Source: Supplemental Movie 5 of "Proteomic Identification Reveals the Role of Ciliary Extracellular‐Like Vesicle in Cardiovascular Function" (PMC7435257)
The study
The authors examine vesicle-like swellings on primary cilia, which they call ciliary extracellular-like vesicles (cELV). They isolate these vesicles and test, among other things, what they do when added to other cells.

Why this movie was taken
It appears to belong to the tests of added material on intracellular ions in fields of many cultured cells (cell line not stated in the text available). Left panel: Ca2+, measured with Fura2-AM; right panel: Na+, measured with SBFI-AM. Each is shown as a colour-coded 340/380 nm fluorescence ratio; the bar at right runs from low (black/blue) through green and yellow to high (red). The clock is in seconds and starts at -2.90; zero is probably the moment of addition. The related figure uses isolated cELV and ionomycin (a calcium ionophore used as a control). The first and last frames show different fields, so the file probably joins several recordings and the clock may restart; which treatment each one shows is unsure. No scale is given.

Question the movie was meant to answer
Do intracellular calcium and sodium signals change after the addition, and if so when, where and how?

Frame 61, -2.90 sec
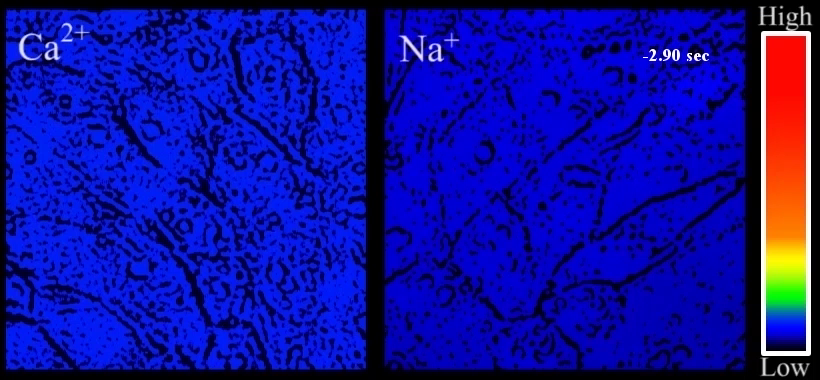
These cultured cells are at rest, holding both free Ca2+ and Na+ low in the cytosol. Cells in general keep Ca2+ near 100 nM, roughly ten-thousand-fold below the medium, by pumping it out through the plasma membrane and into the ER. The Na+/K+-ATPase holds Na+ at around 10 mM against about 140 mM outside. Both ions are therefore poised to rush in if channels open, and the ER can add Ca2+ of its own.

The movie titles this section as the cELV signal in a cell population, with Ca2+ and Na+ measured in two independent experiments. It therefore asks whether isolated cELV disturb either gradient, probably through receptors, channels or fusion. Na+ shows whether a response is selective for Ca2+, but only as a comparison between separate cell populations.

About three seconds before the presumed addition, the Fura2 and SBFI ratios both sit near the bottom of the scale, with no cell spiking and no wave crossing the sheet. SBFI is nearly uniform but already lowest toward the lower right, which may be uneven dye, illumination or background. Ca2+ reads slightly higher than Na+, but the dyes differ in affinity, so that does not rank the two concentrations. The long dark lines probably follow borders of elongated, closely packed cells; the small dark rings and specks are probably thresholded texture, and cannot be read as ion-poor organelles or as cilia.

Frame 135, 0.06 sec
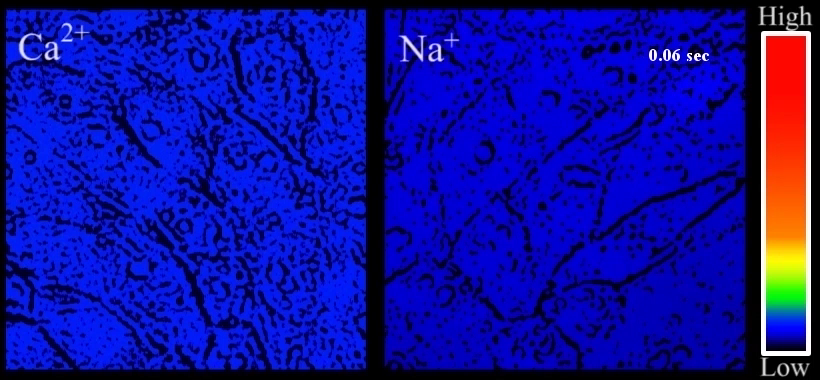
The cells show both ions low right up to the presumed addition, but these three seconds say little about how steady they are. Neither the Fura2 nor the SBFI ratio changes in any cell, and the picture does not refresh at all apart from compression, so one resting image is probably being held. The level is a usable starting point; the constancy is not evidence that pumping and leak are balanced, or that the cells lack slow spontaneous Ca2+ oscillations, which in many cell types recur over tens of seconds.

The lack of response at 0.06 sec says nothing yet about the treatment. Added vesicles must first mix and reach the membrane, and receptor-driven Ca2+ release through IP3 typically takes a second or more.

The dark border pattern differs between the two panels, as expected if Ca2+ and Na+ come from independent experiments, so responses should be compared by population rather than cell by cell.

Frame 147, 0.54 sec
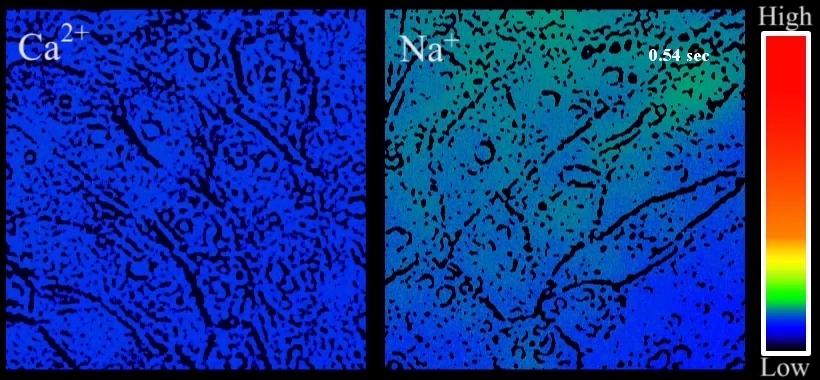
The cells in the Na+ field now read higher for Na+, while Ca2+ in the other field stays close to rest. The SBFI ratio steps up between 0.06 and 0.14 sec to about twice its resting level on the scale, then holds steady to 0.54 sec. It is highest toward the upper part of the field and lowest at lower right, the corner that already read lowest at rest. If the rise is real, Na+ is probably entering down its steep gradient through opened channels or transporters.

The step is suspiciously abrupt, however. No front crosses the field, and the gradient passes smoothly over presumed cell borders instead of differing cell by cell. A gradient already present at rest also points to uneven dye, illumination or background, although it cannot by itself explain the step. The Fura2 ratio shifts only very slightly at the same moment, which suggests both panels refreshed together and leaves the true onset and speed unresolved. Because the two ions were recorded in independent experiments, this does not show Na+ entering without Ca2+ in the same cells. A vesicle-specific effect cannot be claimed yet.

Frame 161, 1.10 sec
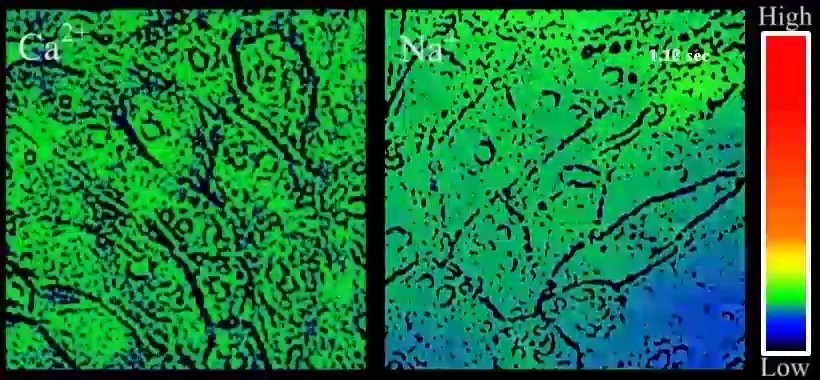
The cells in the Ca2+ field now respond clearly: cytosolic Ca2+ climbs in two steps, a large one at about 0.62 sec and a small one at 1.10 sec. In the separate Na+ field, SBFI rises further at 0.62 sec, then partly falls back by 1.10 sec; most of the field stays above its 0.54 sec level, with a sharper loss at lower right.

Both ratios change only about every half second, so the steady Na+ level noted earlier was probably a held image, and order within each step is unknown.

The Fura2 ratio rises almost everywhere together, with no wave passing between cells. That fits Ca2+ entering every cell at once through channels better than IP3-driven release, which usually begins at different times in different cells. Since the two ions come from independent experiments, the earlier Na+ step cannot be taken as the trigger for Ca2+.

The Na+ fall is surprisingly quick, since the Na+/K+-ATPase usually needs tens of seconds or more to clear a bulk load. With the same smooth gradient persisting across presumed cell borders, a mixing or optical disturbance remains plausible for Na+.

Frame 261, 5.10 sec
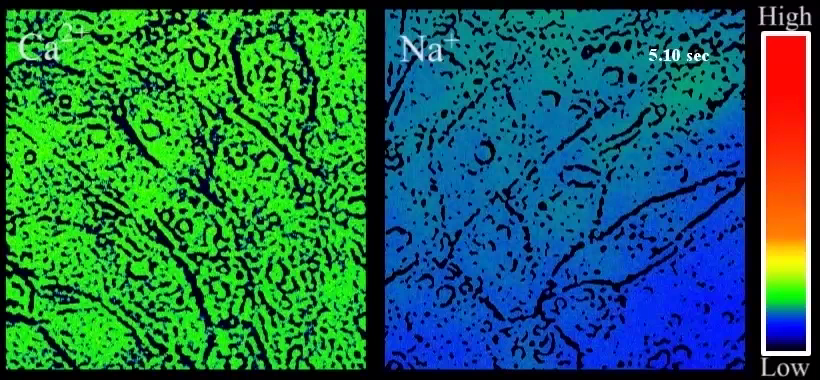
The cells now pass their peak for both ions and begin a partial return. The Fura2 ratio jumps field-wide at about 1.7 sec to its highest level yet, near 1.9 sec, falls until about 4.3 sec, then regains a little across the field by 5.1 sec. It keeps about two thirds of its peak rise, so continuing entry or release probably still meets most of what pumps, mitochondria and buffering remove. The small shared rebound could be renewed release or entry, or a slight change in focus or background. The peak stays in the lower quarter of the scale, but without calibration that does not give a concentration.

The SBFI ratio falls more steadily, with no rebound, remaining highest in the upper field. At 5.1 sec it still keeps half to nearly two thirds of its peak rise, so some Na+ influx may persist. The early fall still seems fast for bulk Na+ clearance. Because the smooth gradient persists as the whole field fades, a decaying mixing or optical disturbance remains possible; the Ca2+ rise, which lacks that gradient, is the more convincing cellular response.

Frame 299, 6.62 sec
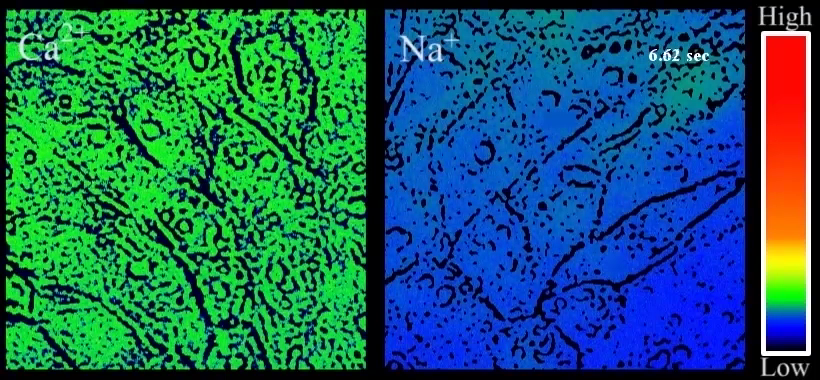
The cells lose the small Ca2+ gain they had just made, while Na+ keeps drifting down. The Fura2 ratio is nearly steady until about 5.6 sec, then eases across the whole field by 6.62 sec, to about half of its peak rise and still well above its starting level. The plasma-membrane Ca2+ pump and ER uptake probably now outpace weakening entry or release, although this does not exclude continued influx.

The SBFI ratio falls gradually, with the upper field still highest. It too keeps about half of its peak rise, including at lower right, where the level is low on the scale but still nearly double rest. The two falls come from independent experiments, so they cannot be coupled through Na+/Ca2+ exchange. Separate clearance by pumps is possible, but the smooth Na+ gradient still ignores presumed cell borders, so a fading optical or mixing disturbance remains open.

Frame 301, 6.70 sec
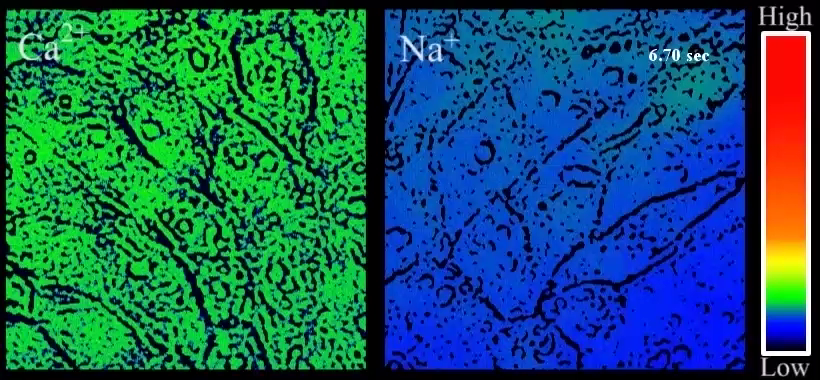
The cells continue to clear Ca2+ slowly, and Na+ slips by a similarly tiny amount in its own field. Over these 0.08 sec the Fura2 ratio drops very slightly across its field, by little more than flicker, and remains well above rest. Because the panels refresh in steps, this is probably one update of the shallow decline already under way, not a sudden burst of pumping, and a rate should not be read from it.

The cells show no fresh Ca2+ spike and no wave. The slight drop is shared across neighbouring cells instead of appearing in single cells. That is compatible with Ca2+ removal slightly exceeding entry in every cell, but slow dye bleaching or background drift could also lower the ratio this evenly. The SBFI ratio keeps its gradient, highest in the upper field, so the doubt about an optical or mixing cause for Na+ stands.

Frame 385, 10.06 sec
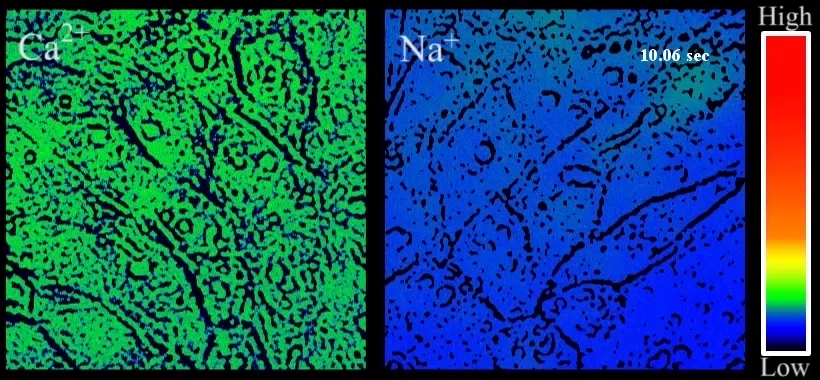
The cells are still lowering Ca2+ slowly, and Na+ is now falling so gradually that it is almost level. The Fura2 ratio holds nearly steady until about 8.4 sec, then slips a little across the field. It keeps nearly half of its peak rise, with no new spike or wave. Entry or store release probably persists and nearly matches removal by the plasma-membrane pump, ER uptake and mitochondria; if the source had shut off, many cell types would clear Ca2+ appreciably within several seconds. Slow drift of the dye signal could still contribute to so small a decline.

The SBFI ratio loses only a trace over these 3.4 sec and remains highest in the upper field. It also keeps about half of its peak rise, in the lower right as well as the upper field, so Na+ has not returned to rest and has recovered no further than Ca2+. Unlike the steep early fall, this slow tail is compatible with Na+/K+-ATPase clearing a modest load. A brief mixing disturbance alone therefore explains the remaining signal less well, but a lasting, uneven background shift could, since the gradient still crosses presumed cell borders.

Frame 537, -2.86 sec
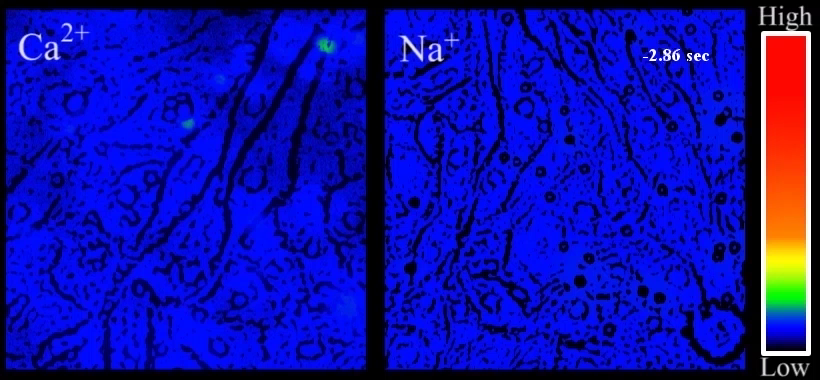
These are new cells at rest before ionomycin, as the movie titles this section, so the fall in both ratios since 10.06 sec is a change of recording, not recovery. The response to cELV was still incomplete in its return when that recording ended.

The Fura2 ratio is low across most of the Ca2+ field, but two small spots read higher. They could be stressed or leaky cells, local Ca2+ activity or dye-rich debris; a single time point cannot show whether they are transient. The SBFI ratio is low and nearly even, without the gradient seen in the first Na+ field.

Ionomycin ferries Ca2+ across membranes in exchange for protons, so it should load the cytosol from medium and ER without needing receptors. It carries little Na+ itself.

Here too the title states that Ca2+ and Na+ come from independent experiments, so a Na+ change cannot be tied to Ca2+ in the same cells.

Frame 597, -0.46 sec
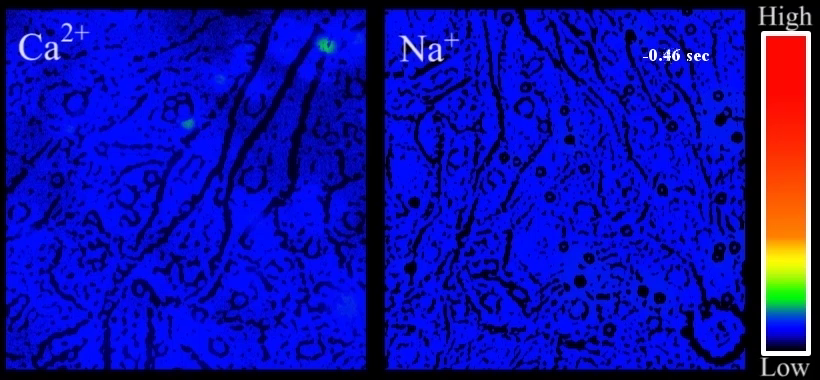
The cells stay at rest before the presumed ionomycin addition: over these 2.4 sec neither Ca2+ nor Na+ changes beyond flicker, and no cell spikes or starts a wave.

The two spots of higher Fura2 ratio in the Ca2+ field keep their place, size and level. Local Ca2+ puffs in other cells usually fade within about a second, so brief release events now look unlikely. A leaky or stressed cell holding raised Ca2+, or dye-rich debris, remains possible. The somewhat lower Ca2+ reading beside the elongated borders also persists, so it is probably a standing difference in cell state, dye loading or background.

The constancy is weaker evidence than it looks, because the display may be holding one baseline image, as suspected in the first recording. If these are live updates, they show pumping balancing leak, a usable baseline against which an ionophore-driven rise should stand out.

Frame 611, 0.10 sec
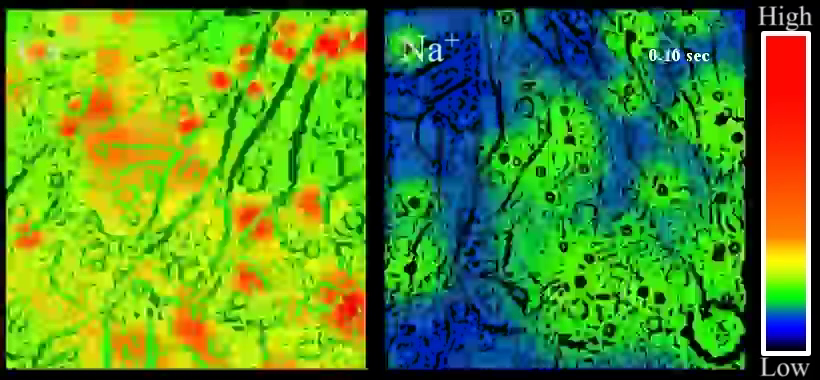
The cells now respond to the presumed ionomycin in a single update: within 0.56 sec cytosolic Ca2+ jumps across the whole field to about a quarter of the scale, and a few compact cells or cell regions go well past the middle. Ionophore probably carries Ca2+ in from the medium and out of the ER, outrunning the pumps. The bulk of the field has already reached what cELV produced only at its peak, near 1.9 sec, and the compact patches far exceed it. Both spots that were high at rest now lie in high-Ca2+ regions, making inert debris less likely and poorly controlled or heavily dye-loaded cells more plausible.

Na+ also rises everywhere, most in rounded islands, while neighbouring areas reach roughly twice their resting level. Unlike the earlier smooth gradient, this looks like differences between cells. Since ionomycin carries little Na+, forward Na+/Ca2+ exchange or Ca2+-activated cation channels may admit it, though this is a guess from separate experiments.

So large a rise by 0.10 sec is fast for mixing and membrane partitioning, so zero may not mark addition exactly; stepped display updates also obscure the onset.

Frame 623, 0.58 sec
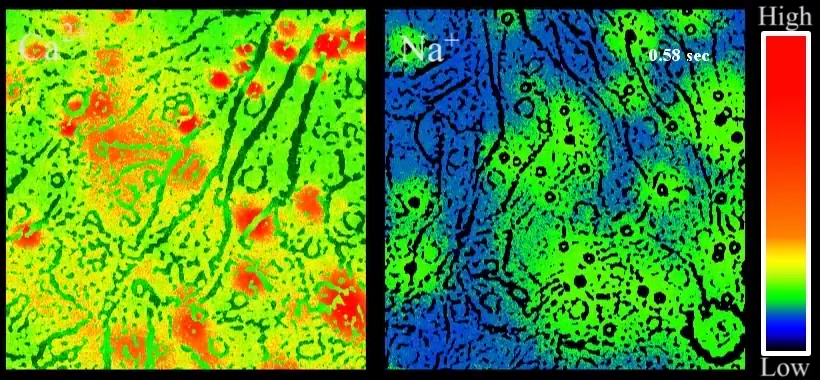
The cells hold the state they jumped to: cytosolic Ca2+ stays raised across the field and Na+ stays raised, most in the same islands, with no clear further rise, recovery or spread over 0.48 sec. The apparent sharpening is video compression clearing, not new ion texture. This interval matches the display's update step, so one image is probably being held, and it cannot show that ionophore-driven Ca2+ entry is already balanced by removal.

The clearer view shows that most of the Ca2+ field sits only about a quarter of the way up the scale, with just compact patches well above the middle. Those cells may have weaker pumping, larger stores or more ionophore, though unequal dye loading remains possible.

The Na+ islands have graded edges, and some dark lines run through them without a step in ratio. My reading of them as differences between cells is therefore less secure: either those lines are not cell borders, or the islands include out-of-focus signal or grouped cells.

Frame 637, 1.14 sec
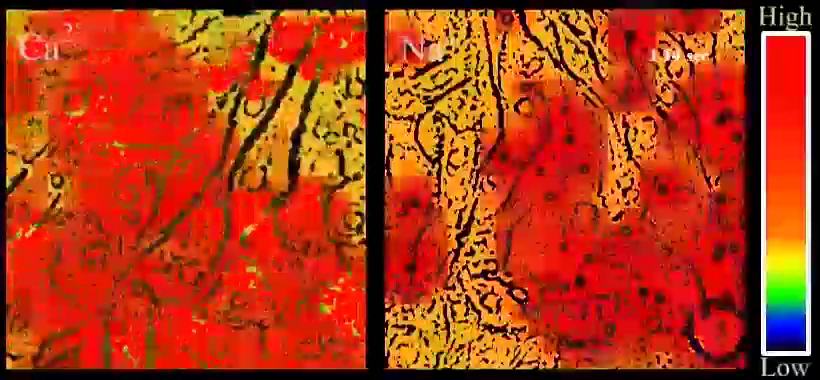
The cells are still gaining both ions, so the pause at 0.58 sec was probably a held image and not entry balanced by removal. Cytosolic Ca2+ rises in two steps, near 0.62 sec and again by 1.14 sec, until most of the field sits in the upper part of the Fura2 scale; cells beside the long borders in the upper right lag. Ionophore is probably still outpacing the pumps, with uneven loading or clearance leaving that pocket behind. Fura2 and the display may both be saturating, hiding further rise.

Na+ climbs in the same two steps: the islands reach about a quarter of the scale and then its upper part, while the areas between them follow at a lower level, to about a third. The whole field responds, from an uneven start. Cation channels or a membrane leak could admit Na+, as could forward Na+/Ca2+ exchange, but so large a bulk rise within about a second is surprising, so a dye or optical contribution remains possible. Block-shaped island edges are compression, not cell borders.

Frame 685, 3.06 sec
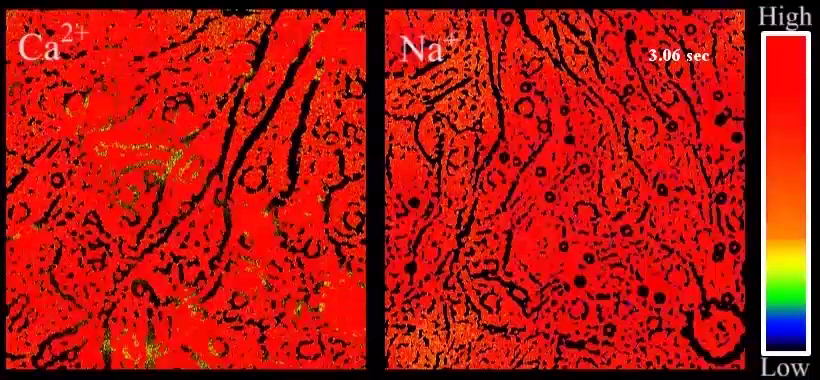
The slower cells now catch up, so nearly the whole of both fields reaches the upper part of the scale. In the Ca2+ field, the pocket beside the long borders climbs stepwise, fastest until about 2.4 sec, and is still rising at 3.06 sec. That pocket therefore responded late or from a lower start, so my suggestion that stronger clearance was holding it back now looks less likely. Ionomycin probably keeps carrying Ca2+ in faster than the pumps can remove it, but a saturating Fura2 signal or display would hide any remaining differences between cells.

The Na+ areas between the islands follow the same course, mostly rising by about 2.4 sec; the upper-left and lower-left areas still read slightly lower. Neither field recovers, unlike the first recording, where both ratios were already falling at this time. Membrane leak, cation channels or forward Na+/Ca2+ exchange could admit Na+, but near-total uptake this fast leaves a dye or optical contribution open. The apparent levelling elsewhere may be a ceiling, so it does not show balanced fluxes.

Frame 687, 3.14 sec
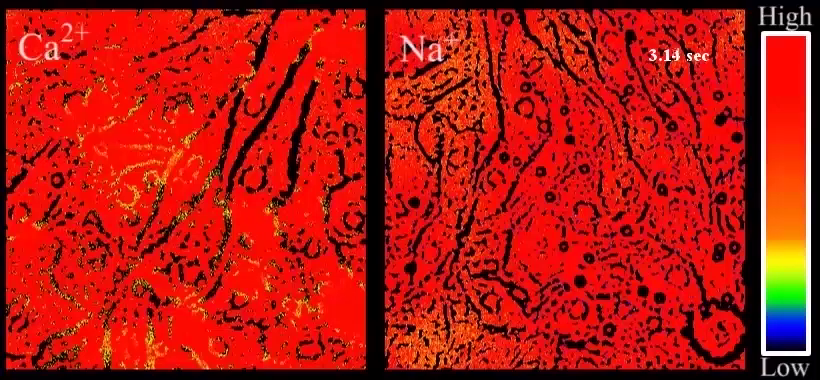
The cells are still raising Ca2+, while Na+ has started to slip back in part of its field. In the Ca2+ field, most cells were already at the top of the Fura2 scale, but the dark border lines and rings around the centre and lower left now fill in with middle to upper values in a single update. The levelling at 3.06 sec was therefore probably a display ceiling, with ionomycin still loading Ca2+ faster than the pumps remove it. Because these lines pass through intermediate values, at least some are probably thin or dim cell edges rather than empty gaps, although a shifting threshold or background could fill them too.

The SBFI ratio drops slightly in the upper-left and lower-left areas, which were already lowest, and in streaks near the top. Na+ export may be overtaking entry there, but one small step could equally be optical drift, and a ceiling may hide similar losses elsewhere.

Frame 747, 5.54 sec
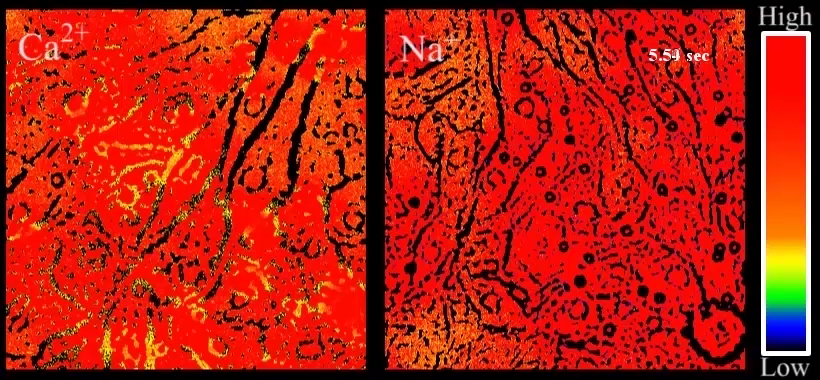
The cells have begun to lose some of their ionomycin-driven Ca2+ load, first where the rise came late. The Fura2 ratio eases from about 4 sec beside the long borders, along the top and at the left edge; by 4.7 sec the drop is clear, and it deepens slightly by 5.54 sec. It stays far above rest. Clearance by the plasma-membrane pump and mitochondria probably now exceeds entry there, perhaps as ER stores empty. These cells may clear Ca2+ better, reviving an idea I had set aside, or may simply have peaked lower, so that a field-wide fall emerges here first while the display ceiling hides it elsewhere.

The thin lines and rings near the centre also slide from upper toward middle values, so their filling at 3.14 sec was weak evidence for continued loading.

Na+ slips further in the same upper-left and lower-left areas, is lowest at about 4.8 to 5.1 sec, then regains part of the loss by 5.3 sec. The two separated areas dip and turn in the same steps, so a shared shift in illumination, focus or background explains this better than export by individual cells. The rest stays at the ceiling.

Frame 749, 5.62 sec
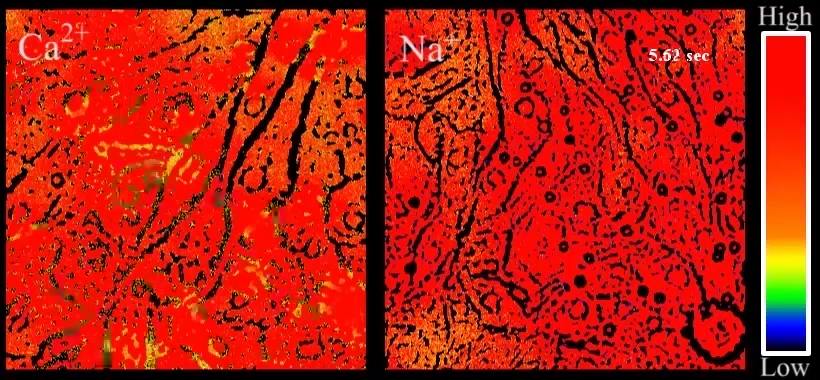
The cells in the centre and lower left of the Ca2+ field are probably now losing Ca2+ too, although their bulk still reads at the top of the Fura2 scale. In one display update, the thin lines and rings there drop from middle values toward the bottom, reversing their filling at 3.14 sec; the smeared patches on them are compression at the update. If these structures are thin cell edges, they may reveal a decline that the ceiling hides in thicker regions. That would favour a field-wide fall, with pumps and mitochondria starting to outpace ionophore entry, over better clearance only beside the long borders.

The evidence is weak, because dim pixels near a display threshold can drop out with a small loss of dye signal or a background shift, without any change in Ca2+. The pocket beside the long borders barely changes over these 0.08 sec.

Na+ shows no change over this interval.

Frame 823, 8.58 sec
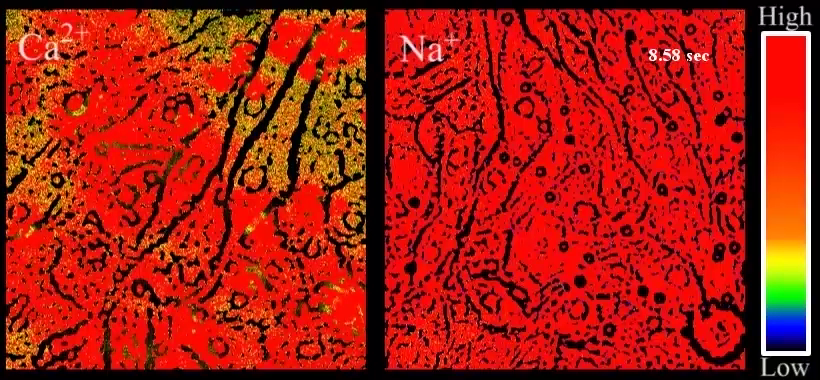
The cells are now losing Ca2+ clearly where the decline began, while Na+ climbs back. Beside the long borders, along the top and at the left edge, the Fura2 ratio slides slowly until about 7.5 sec, drops more sharply at about 7.6 and again at 8.1 sec toward the lower-middle of the scale, and reaches its low at about 8.4 to 8.58 sec. Plasma-membrane pumps and mitochondria probably outpace ionophore entry there, perhaps as ER stores empty. Rounded patches right beside this pocket stay at the ceiling, so clearance or ionophore load probably differs locally, though bleaching or uneven dye could exaggerate it. New speckled losses in the lower centre and the continued fading of thin lines favour a wider decline hidden by the ceiling.

The Na+ areas at upper left and lower left climb stepwise and almost rejoin the ceiling by about 8.4 sec, so any net Na+ export was brief. Renewed entry through leak, channels or forward Na+/Ca2+ exchange could explain this, but the two separated areas rise in the same steps, which suits a shared optical drift better; separate experiments cannot link the two ions.

